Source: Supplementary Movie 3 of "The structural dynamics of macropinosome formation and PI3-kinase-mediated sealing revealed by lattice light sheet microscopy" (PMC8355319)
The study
The authors film living mouse macrophages in 3D to follow macropinocytosis, the uptake of extracellular fluid by plasma membrane extensions called ruffles, and ask how membrane shape relates to PI3-kinase (PI3K) activity.

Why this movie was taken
It is part of the basic description, with no inhibitor or acute stimulus mentioned. It shows part of a fetal liver macrophage expressing Mem-mNG (mNeonGreen targeted to the plasma membrane; it also remains on vesicles derived from it) and AktPH-mSc (mScarlet-I probe binding the PI3K products PIP3 and PI(3,4)P2). Left: solid blue isosurface of Mem-mNG, which hides the interior. Right: same region as a maximum-intensity volume, Mem-mNG green and AktPH-mSc magenta; overlap looks whitish. Both views are tilted 25 degrees. The region is about 21 x 19 x 15 µm; frames are about 6.25 s apart; the printed clock (min:s) runs from 00:00 to 10:17.

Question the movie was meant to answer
How does the membrane surface change over time, and where and when does the AktPH signal appear relative to membrane structures?

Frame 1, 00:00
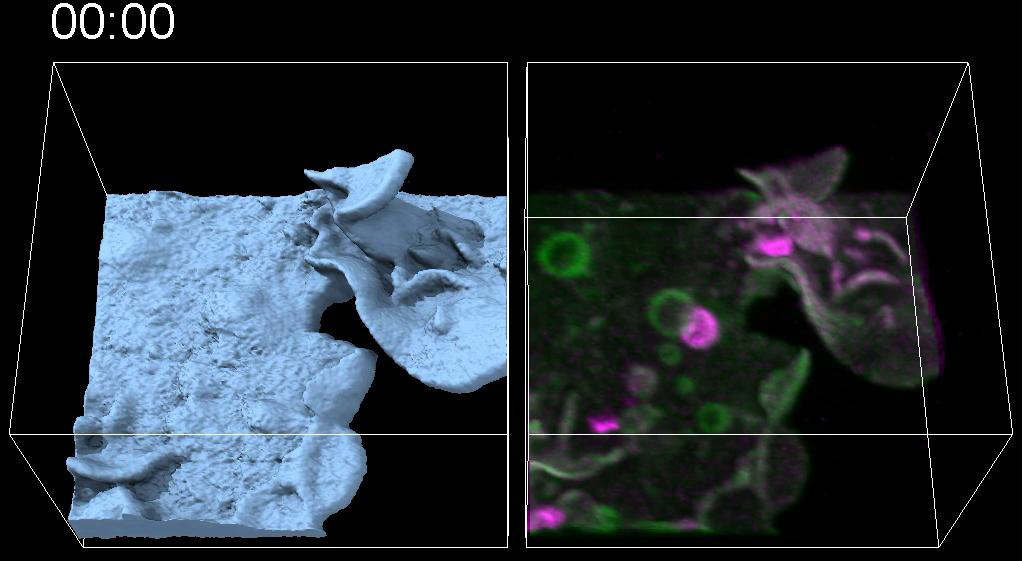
Macrophages drink by pushing out thin, actin-driven sheets of plasma membrane, called ruffles, that can curl, fold into cups and seal around extracellular fluid as macropinosomes. From other work, PI3K makes PIP3 in the cup membrane, and PI(3,4)P2 follows as PIP3 is dephosphorylated; these lipids recruit effectors that help cups close, and are then lost as the vesicle matures. Here Mem-mNG reports membrane shape and AktPH reports those lipids, so the movie can ask whether the lipid signal comes before, during or after a ruffle becomes a compartment.

This cell is already ruffling, with no acute stimulus described. One edge carries a broad, curved lamella with upright folds on its surface, while shorter ruffles rise from the neighbouring margin and the flatter dorsal surface. AktPH is modest along most of these sheets but intense in a compact patch at the base of the large ruffle, so PI3K products are concentrated locally. Inside, several round Mem-mNG vesicles, probably macropinosomes, lack obvious AktPH, whereas a smaller one beside or overlapping a larger vesicle is strongly labelled. Probably these are different ages, the labelled one being newest, but a single frame cannot show its origin or whether it has sealed.

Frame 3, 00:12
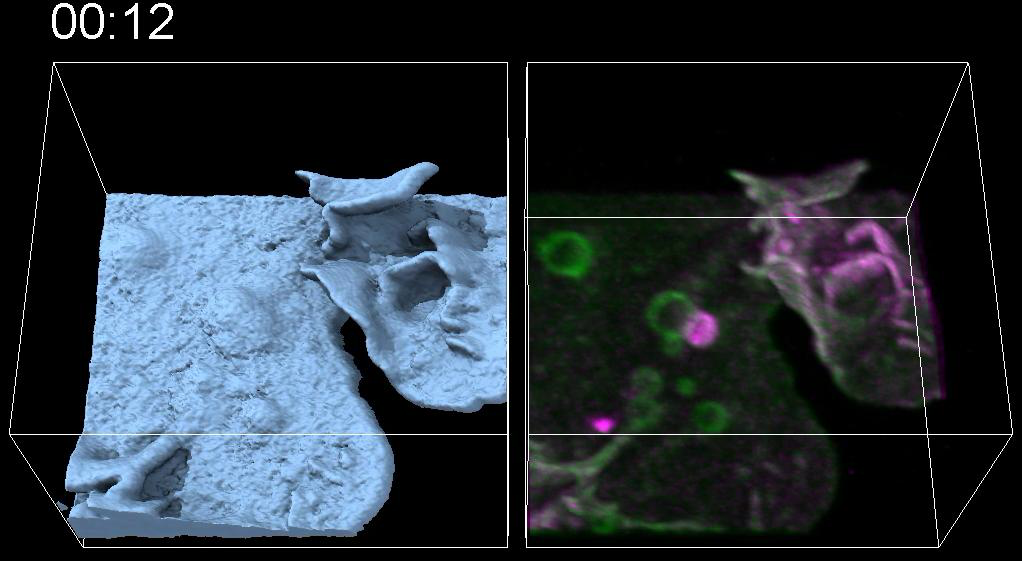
On the large lamella, the macrophage is reshaping a low fold into an open, cup-like pocket within about 12 seconds, probably by actin polymerisation pushing up its rim. AktPH was already present on the curved ridges here and is now stronger along the pocket's walls and the neighbouring ridge. Those membranes stand out in AktPH over Mem-mNG, so edge-on or folded membrane alone is unlikely to explain the gain. PI3K products are therefore enriched while this structure is still open, though nothing yet shows it will seal.

The compact patch at the ruffle's base largely disperses by 00:06, so that enrichment was short-lived; lipid turnover or movement of the membrane could explain it. Along the neighbouring margin, the upright ruffles flatten as a smooth lamella spreads outward with little AktPH, so protrusion alone does not bring a strong lipid signal. The bright internal vesicle keeps its AktPH, and its larger neighbour remains unlabelled.

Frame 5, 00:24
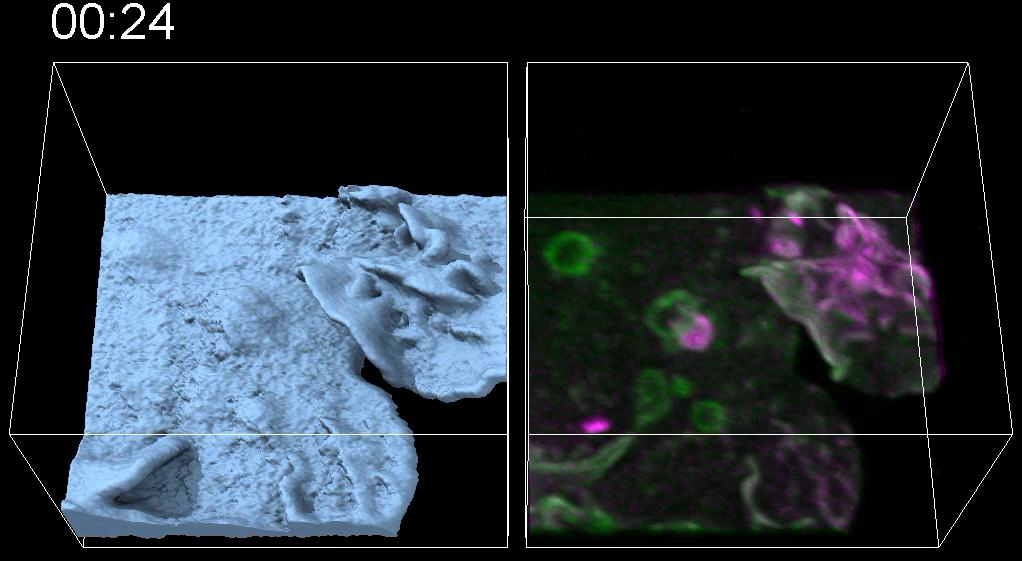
The macrophage closes the mouth of the open pocket within about 12 seconds: the opening narrows to a deep hole by 00:18, then only small dimples and low ridges remain. Its walls may have fused to seal in fluid, or the cup may simply have folded down. No separate round vesicle can yet be resolved beneath it, so I would not call this a macropinosome. AktPH spreads into a brighter tangle across the crumpling membranes, so PI3K products persist as the pocket narrows, although packing of folds in projection adds to the brightness.

The tall ruffle behind it sinks towards the cell surface, probably as its actin support is lost. Its upper sheet carried little AktPH, while small bright patches remain near its base. The neighbouring margin keeps advancing and raises a new short ruffle that is mostly Mem-mNG, with only faint, patchy AktPH nearby, so here too a ruffle rises without strong enrichment. The labelled internal vesicle looks slightly dimmer, too small a change to call lipid loss.

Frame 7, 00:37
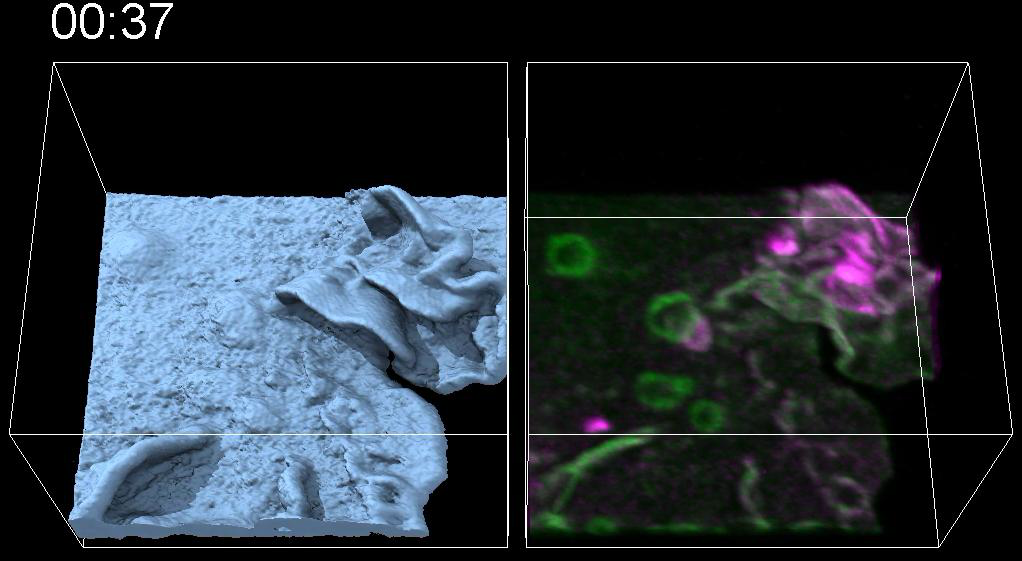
The macrophage is rebuilding the ruffle region that had just crumpled. At its back, a sheet rises and arches over a new hollow by 00:37, while the lamella's inner edge lifts and advances over the dorsal surface as an overhanging fold. Actin polymerisation probably drives both, but their lipids differ: the rear folds are rich in AktPH, whereas the overhanging sheet is mostly Mem-mNG. Two AktPH patches among or beneath the rear folds become compact and intense. They could be newly enclosed compartments or tightly packed folds; no clear vesicle outline shows that the earlier pocket sealed.

The labelled internal vesicle has now clearly dimmed in AktPH over successive frames while its membrane remains visible. Because AktPH brightens elsewhere, bleaching is unlikely, and lipid turnover is the probable cause.

On the neighbouring margin, a curved ridge becomes a small ring-like ruffle with only weak AktPH, while the ruffle farther back widens its hollow without obvious enrichment.

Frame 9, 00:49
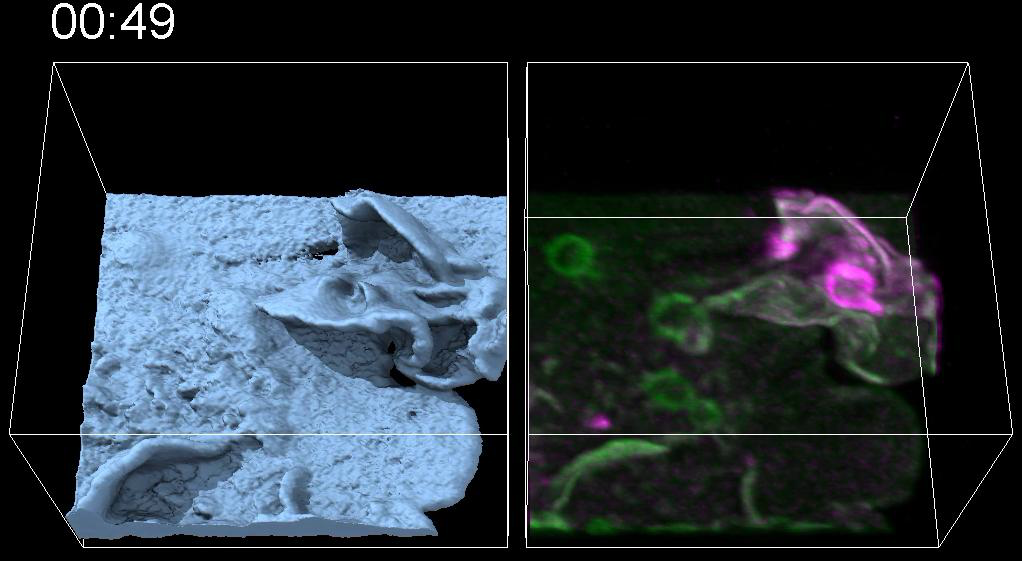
The macrophage has probably enclosed fluid beneath the folded lamella: the larger of the two compact AktPH patches resolves by 00:43–00:49 into a ring around a dark lumen, with a short tail, while the folds around it flatten. This favours a nascent macropinosome over packed folds. It very probably comes from the earlier pocket: the AktPH focus appeared where the pocket's mouth had shut at 00:24 and has stayed almost in place since, gaining intensity until now, although a thin opening to outside cannot be excluded. Some PI3K product was therefore present on the open pocket, but the strongest enrichment came about 25 seconds after its mouth visibly closed.

Beside it, a dimple deepens into a small crater on the lamella's upper surface. The overhanging sheet's free end curls into a hook with little AktPH, whereas the rear sheet's rim stays AktPH-rich as it arches higher.

On the neighbouring margin, the ring-like ruffle flattens by 00:43 as the lamella advances, leaving no visible vesicle. The older labelled vesicle loses nearly all its AktPH but keeps its membrane, strengthening the case for lipid turnover.

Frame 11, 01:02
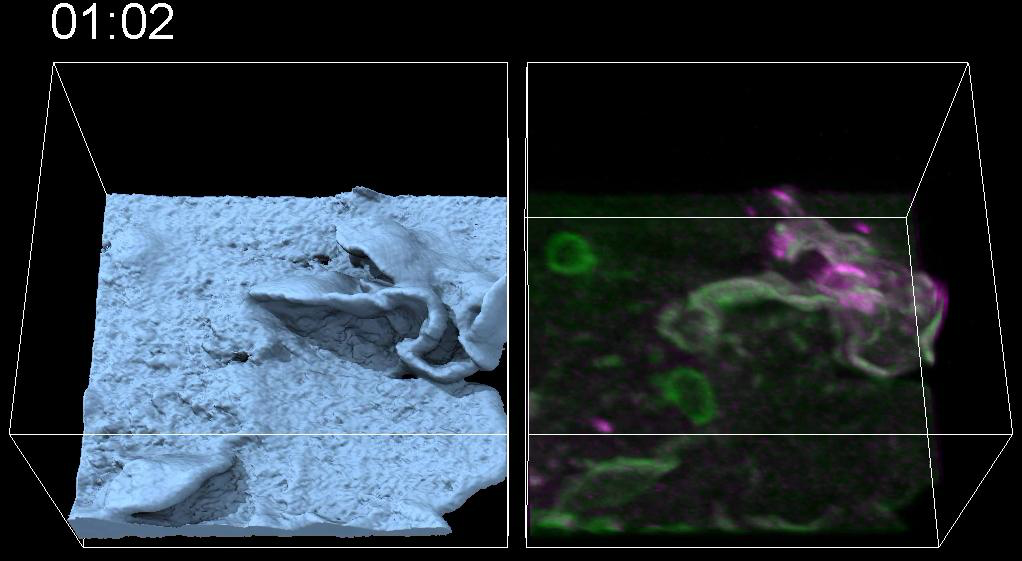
The macrophage may be merging older macropinosomes. The vesicle that lost its AktPH and its larger neighbour give way to a single Mem-mNG outline by 00:56, and a second unlabelled pair becomes one larger oval by 01:02. Fusion is a good candidate, but overlap in projection could look similar.

The AktPH-lined compartment is still a clear ring at 00:56; by 01:02 it looks flattened beneath the folds, and its AktPH has begun to fall. The rear sheet also loses its AktPH-rich rim as it folds down towards the overhanging sheet, so PI3K products are now declining across this whole site. Whether the compartment has sealed is not directly visible.

The crater flattens without a visible vesicle, so that dimple was probably abortive. The overhanging sheet's hook and a sheet rising opposite now border a deep, open hollow with mostly weak AktPH, showing that large curved walls can form without strong enrichment.

On the neighbouring margin, the small ruffle vanishes and the larger one flops over, again with little AktPH.

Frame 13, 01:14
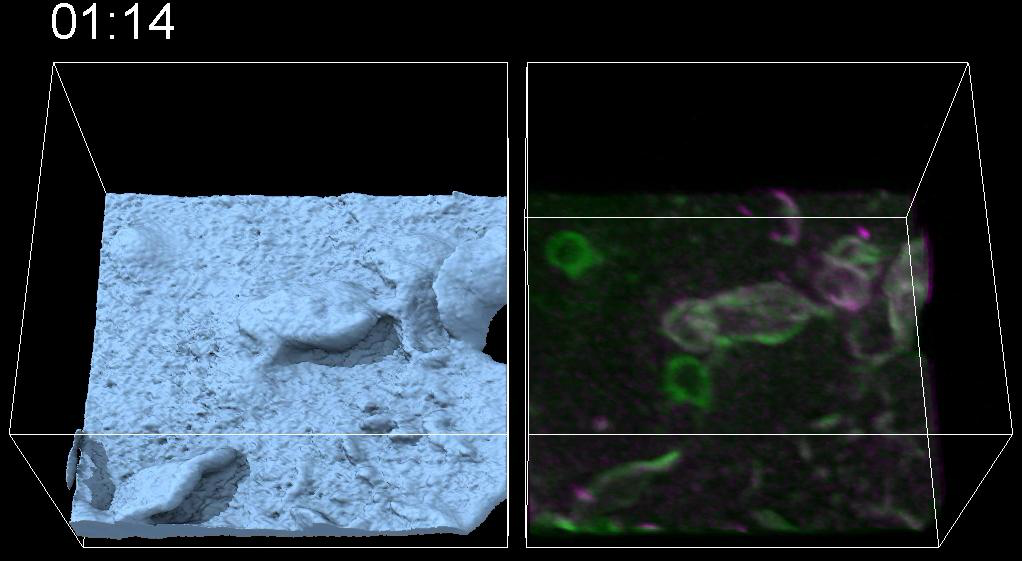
The macrophage is folding its ruffles down over the dorsal surface, and its PI3K products are falling as it does so. The overhanging sheet lowers like a lid, narrowing the hollow beneath it to a slot that is still open at 01:14, with little AktPH on the sheet. The rear sheet flattens and the hook folds away, probably as actin support is lost.

Where AktPH was strongest, the tangle thins to reveal two rounded Mem-mNG outlines. The nearer one still has a weak AktPH rim and lies where the intense AktPH ring was, so it is very probably that compartment, now a macropinosome that has lost most of its PI3K products within about 25 seconds of their peak. The other, behind it, carries little AktPH and could be a second small vesicle or a flattened fold. A separate AktPH-rich arc persists farther back, so lipid loss is not uniform.

The unlabelled oval vesicle becomes rounder, as expected if two vesicles had fused and relaxed, which supports fusion without proving it.

At the outer edge, a broad sheet rises and curls inward with AktPH along its rim, while small ridges appear on the lamella.

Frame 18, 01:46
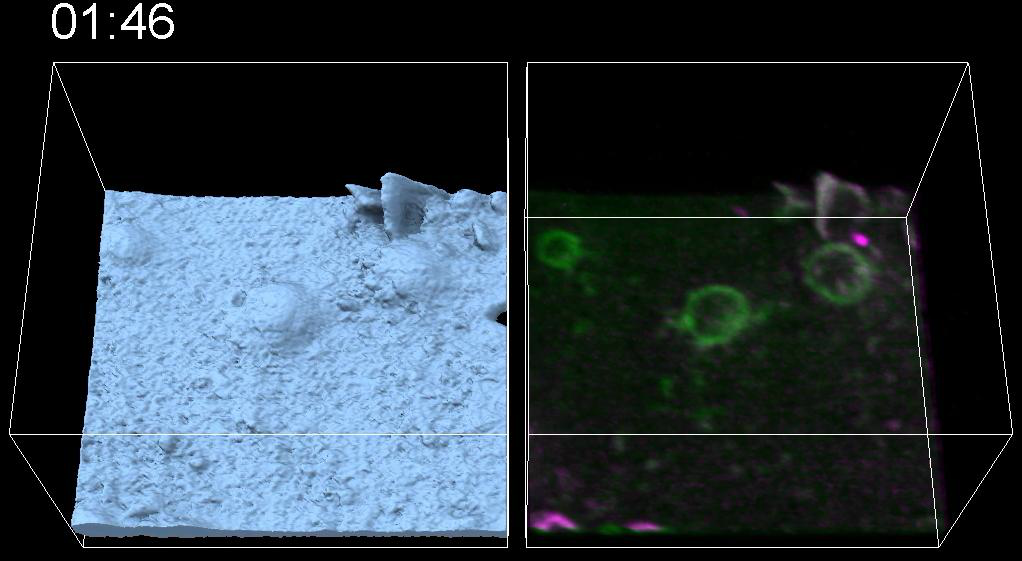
The macrophage leaves one clear new macropinosome from this first burst, while its large overhanging sheet probably collapses rather than drinks. At the rear, the compartment that had carried the AktPH ring rounds up under a dome by 01:27, absorbing or flattening the smaller outline behind it. Its weak AktPH rim fades further, while an intense spot beside it persists. Rounding and lipid loss together fit a sealed vesicle.

The overhanging lid narrows its slot at 01:21 and is only a ridge by 01:27. A round vesicle then stands out under a dome here, but it was already present beneath the lid's free end, as the product of the earlier merger. The other unlabelled vesicle touches it at 01:21 and is no longer separate at 01:27. The resulting vesicle is only slightly larger than those two together would make, so their fusion explains most of its size, and the slot contributed little or no fluid. The Mem-mNG-rich extension at its side, which shortens from 01:27 to 01:46, is probably the collapsed lid or a flattened pocket of it. The lid's AktPH was only modest and fades, so this site shows no strong lipid phase.

The outer curled sheet collapses without a visible vesicle, yet AktPH patches brighten along that edge. At the back, a new ruffle rises with AktPH on its folds, so ruffling restarts beside the new vesicle.

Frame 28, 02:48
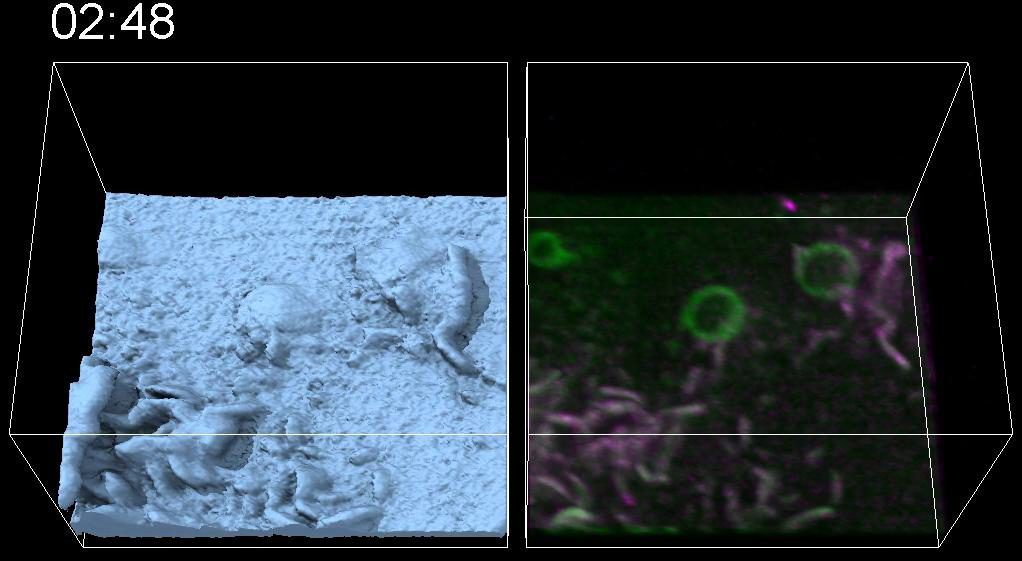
The macrophage passes through a quiet spell and then launches a second burst of ruffling. The rear ruffle folds down until the dorsal surface is almost smooth at 02:17. By 02:29 many short ridges have erupted near the outer edge, and by 02:48 they have grown into tall sheets around open hollows, probably through renewed actin polymerisation. AktPH is weak on the first ridges, then builds up among the crowded central folds, while outlying ridges stay richer in Mem-mNG. Compact AktPH patches lay along this edge before the eruption and are no longer distinct afterwards; they might mark local PI3K signalling that primed it, or be unrelated compartments.

Beside the rear vesicle, small AktPH-positive folds give way to a long, curved upright wall.

The two domed vesicles persist throughout, which strengthens the case that they are sealed macropinosomes. The central one loses its side extension and becomes smoothly round, and both now show little AktPH, consistent with maturation. The intense spot moves away from the rear vesicle while staying bright, so it is probably a separate structure.

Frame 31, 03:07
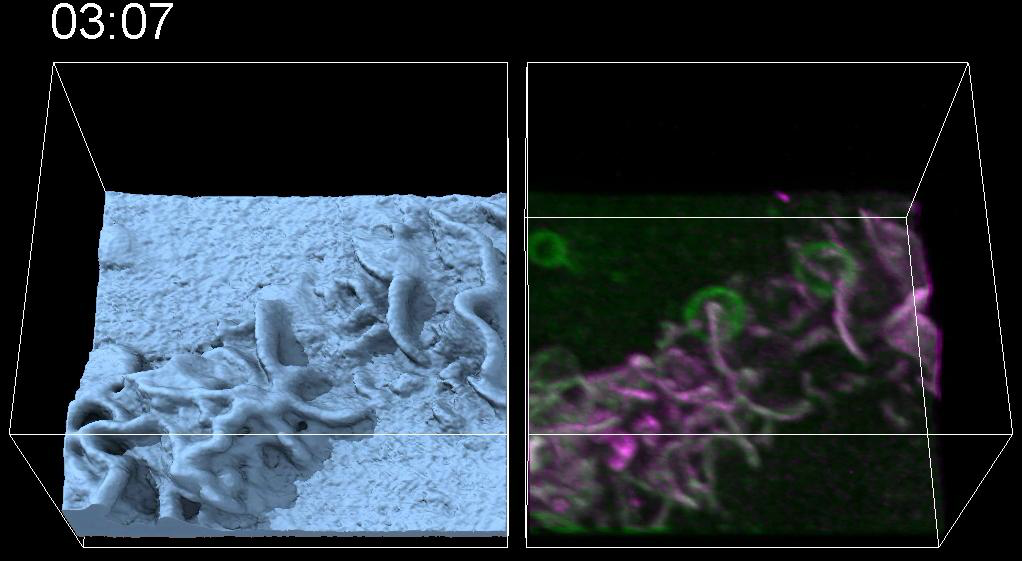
The macrophage's second burst now spreads inward and joins up. Separate ridges lengthen and connect by 03:00 into a branching network of sheets around several hollows. A small fold beside the central macropinosome grows within about 6 seconds into a tall, narrow ruffle, and another rises beside the rear one. Branched actin assembly is the probable driver. Meanwhile, many isolated short ridges on the neighbouring lamella flatten, so ruffles persist mainly where they connect.

AktPH climbs through the crowded network, and by 03:00 it gathers into compact, rounded patches within the folds. Some hollows remain wide open, while the gap under one arched ruffle shrinks to a small hole by 03:07. PI3K products therefore build up before closure is evident; the patches could be cup bases, new compartments or stacked folds. The curved rear wall also becomes strongly AktPH-positive as it folds.

The two older macropinosomes keep Mem-mNG outlines without clear AktPH of their own, despite labelled ruffles crossing them. Renewed PI3K signalling evidently does not relabel these mature vesicles.

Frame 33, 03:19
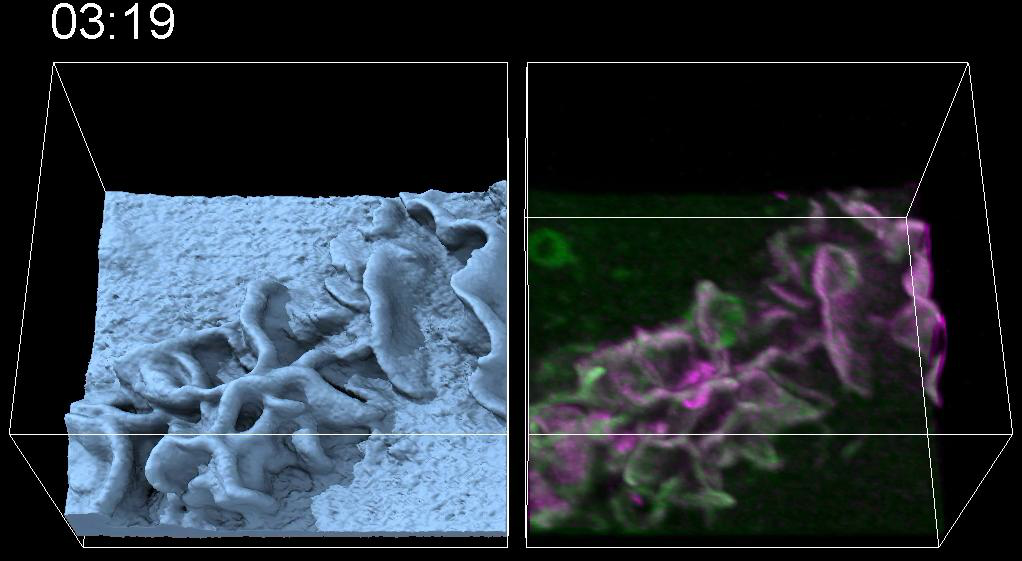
The macrophage is turning its ruffle network into taller, cup-like walls and may have just closed a pocket at its hub. Ridges radiate from a shared hub at 03:13, then thicken and broaden within about 6 seconds. Small holes still visible under the arched ruffle at 03:07 are shut or covered by 03:13. AktPH around the hub stays level over that step, then surges by 03:19 into compact patches at its base, just behind where the holes were. That order suits a pocket that closed first and then gathered PI3K products, although no vesicle outline is resolved and moving ridges could simply have hidden the holes.

Other structures stay open: by 03:19 a raised rim surrounds a deep hole beside the hub, and sheets border wide hollows. Continued actin assembly probably drives this, with connected sheets supplying ready-made walls for cups. Many outer sheets stay richer in Mem-mNG, while an earlier compact AktPH patch farther out shrinks. PI3K products thus remain concentrated in the network's interior, although stacked membrane may add to the signal.

The rear ruffle lengthens over the older macropinosome, its AktPH-positive edge now partly following that outline; overlap is likelier than relabelling. The central macropinosome keeps its Mem-mNG but looks smaller, perhaps compressed or shrinking.

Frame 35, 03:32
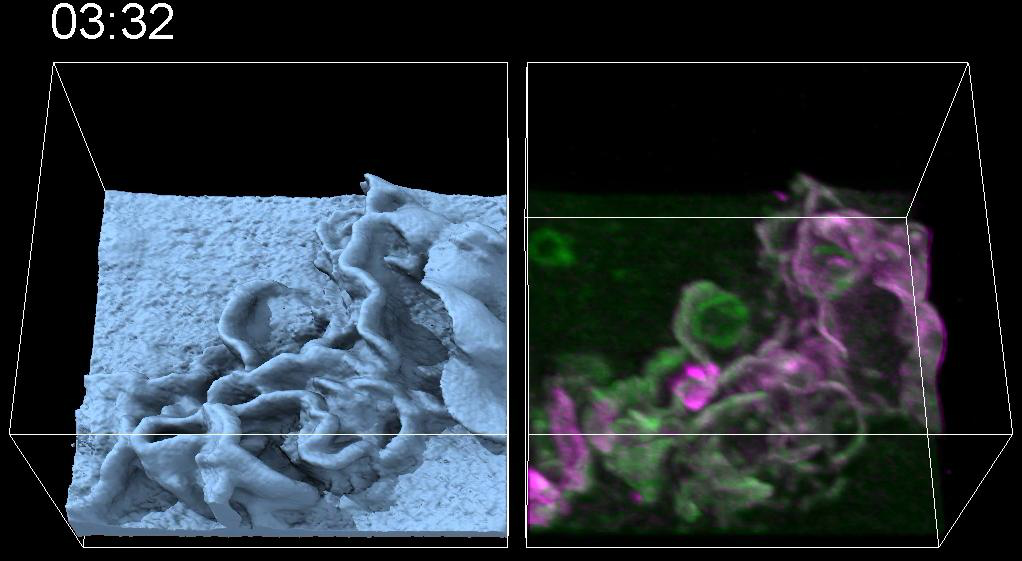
The macrophage has probably made a new compartment at the hub. AktPH there peaks at 03:25, when it forms a compact body at the base of the tall ruffles, far brighter than the open sheets around it; by 03:32 it is a small ring with a dimmer centre, while neighbouring folds become richer in Mem-mNG. Coming about 12 seconds after the holes beneath the arch were lost, this suggests a nascent macropinosome that gathers most of its PI3K products after its mouth closes, although sealing cannot be seen under the folds. The nearby rimmed hole lengthens into an open groove, so its mouth did not visibly close.

On the lamella side, curved ridges rapidly rearrange into a broad, nearly circular ruffle around an open basin. Its outer wall has little AktPH, so a large cup shape again forms without uniform enrichment.

At the back, the ruffle becomes a sinuous wall and a broad sheet folds inward, with AktPH across these membranes. New intense patches also appear at the region's outer edge.

The central macropinosome is again large and round without AktPH, so its apparent shrinkage was probably temporary compression or masking; the ruffle beside it now curves around it.

